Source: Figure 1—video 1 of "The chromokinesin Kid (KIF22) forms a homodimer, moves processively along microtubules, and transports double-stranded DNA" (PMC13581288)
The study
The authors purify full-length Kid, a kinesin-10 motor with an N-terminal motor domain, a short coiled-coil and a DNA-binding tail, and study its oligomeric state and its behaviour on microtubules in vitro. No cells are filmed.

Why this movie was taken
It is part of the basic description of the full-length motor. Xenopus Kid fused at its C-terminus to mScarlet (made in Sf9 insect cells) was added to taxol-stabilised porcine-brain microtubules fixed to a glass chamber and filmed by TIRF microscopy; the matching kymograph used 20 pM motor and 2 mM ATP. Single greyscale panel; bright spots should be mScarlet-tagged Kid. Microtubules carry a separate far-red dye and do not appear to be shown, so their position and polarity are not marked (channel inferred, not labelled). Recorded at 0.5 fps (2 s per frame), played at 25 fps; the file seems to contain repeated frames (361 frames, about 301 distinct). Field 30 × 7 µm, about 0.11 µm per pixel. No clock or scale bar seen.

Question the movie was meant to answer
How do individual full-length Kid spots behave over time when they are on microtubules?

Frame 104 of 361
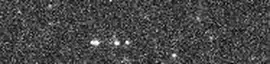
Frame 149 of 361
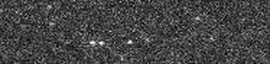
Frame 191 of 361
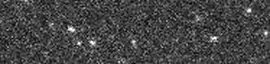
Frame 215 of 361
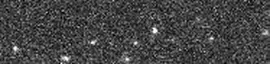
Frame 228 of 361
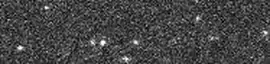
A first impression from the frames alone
Two separate Kid spots creep forward together, keeping a nearly constant gap, as if riding one slowly moving object. Seen: on the contact sheets both spots move in the walking direction at only a few nm/s. Between about frames 114 and 175 each gains roughly 0.6 µm in 100 s, and their gap stays near 3.3-3.6 µm. Both then nearly stop. The rear held Kid and the distant Kid on the same line stay fixed, so stage drift is excluded. The rear creeper disappears and later returns close to its last position (frames 186-217). The notes describe the two creeps separately and do not compare them. Known: the KIF22 tail has been reported to carry a second microtubule-binding site, so Kid could in principle cross-link microtubules. Inference: both spots may sit on a second microtubule or fragment lying along the track, slid slowly toward the same end as the walkers. Gliding driven by glass-stuck plus-end motors would push the filament the opposite way, so it fits less well. Two independent, mostly paused motors that happen to match remain possible.

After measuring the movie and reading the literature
Two slow Kid motors: no rigid link
In one movie, two spots of the motor protein Kid creep slowly the same way along a track, but their spacing changes more than a rigid link would allow, so they probably creep independently.

Most Kid motors in this movie walk steadily along the microtubule, but two spots barely move. The first reader proposed that these two, about 3.4 µm apart, ride one slowly sliding filament. That would mean full-length Kid can link and slide microtubules. One limit comes first: the microtubule channel is not in the file and the paper's figures could not be opened, so one track or two cannot be seen directly.

The creep is real. After removing 60 repeated frames, both spots drift in the walking direction at a few nm/s while two other spots on the line stay fixed. Published walkers move at about 110 nm/s.

A rigid link is not supported. The gap falls from 3.41 to 3.26 µm, then reaches 3.70 µm. Because the rear spot goes dark three times and may return as a new molecule, I tested each visible stretch alone. In 3 of 3 stretches the gap varied more (152, 80, 196 nm) than in any of six artificial rigid pairs placed in the same frames (at most 69, 29, 52 nm). In the first stretch the rear spot was clearly faster, 6.3 against 4.2 nm/s. Small displacements are not significantly correlated over all shared frames; the higher correlation in the first stretch appears equally in pairs with fixed spots.

Some measurements go the other way. In the second and third stretches the two speeds do not differ within error, and both spots drift slightly back in the third. A pair of fixed spots also varied by 194 nm there, probably because visiting spots disturbed one of them. An earlier claim of opposite motion and a threefold speed difference rested on unmatched frames and is withdrawn.

The simplest account is two independent, mostly parked motors drifting toward the same end because the track has one polarity. A spot at the front position seemed to creep before the rear spot appeared, though its identity through a merge is uncertain. A loosely gripped second filament remains possible.

The text read does not discuss slow or paired spots. The nearest known behaviour is full-length kinesin-5, which creeps at 7 nm/s because of its tail. KIF22's tail site is reported, but deleting it leaves velocity unchanged. What remains is two slow particles in one movie; eight ridges tracked in the human Kid movie showed none at that speed. Cause is untested.

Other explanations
1. One rigid sliding filament carrying both (about 0.05). For: same direction; similar slopes from index 100 on. Against: segment-1 gap slope and gap ranges versus implants.

2. Both on a slow second filament but slipping or stepping on it (about 0.10). For: matched direction and a shared slight backward drift in segment 3; a second microtubule site in the KIF22 tail is reported. Against: nothing requires it; unbound microtubules were washed out. The y-offset test was too noisy to decide.

3. Drift or image artefact explains the creep itself (about 0.02). Against: held and far spots stay fixed. Common fluctuation does account for the short-window correlation in segment 1.

4. The front or rear 'spot' is a series of different molecules (the rear blinking or rebinding): undecided, compatible with independence. It makes the 447 nm whole-track range weaker evidence than the within-segment test.

Remaining about 0.03: other.

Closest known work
Nearest opened paper on the same motor: PMC13581288 (source): processive walking at about 110 nm/s; slow paired creep not discussed in the passages read.
Nearest opened paper on the mechanism: PMC7015671: full-length kinesin-5 creeps at 7 nm/s in low salt because of its tail, and slides microtubules. Same speed order; different, tetrameric motor, and a population property.
PMC9302971 (opened): cites a second microtubule-binding domain in the KIF22 tail, but says tail fragments do not localise to spindle microtubules and deleting the site does not change velocity.
PMC9581516 (opened): single kinesin-6 motors are mostly static, some slow and processive.
PMC5347089 (opened): 7 of 61 kinesin-1 motors paused, without preference for annealed defects.
PMC5992172 (abstract only): tail slippage of kinesin-14 slows sliding.
Left as new: nothing for linked motion; at most two slow Kid particles not discussed in the text read.

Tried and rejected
- Chi-square for a constant gap (334 on 14 d.o.f.): fixed spots also fail it (105, 148), so errors are too small; not used.
- Phase slopes on unmatched frames (front 5.9 vs rear 1.9 nm/s; opposite motion near index 194-203), which I used in my first draft: withdrawn, because the rear was visible for only part of that span, and on matched frames segments 2-3 do not differ.
- First-segment correlation: not specific to the pair.
- First implant shared noise with the front track and was rerun with independent noise, then with the real geometry and per segment.
- y-offset for a second filament: too noisy.
- hKid creep rates: no match to 3-6 nm/s in 8 chosen ridges.

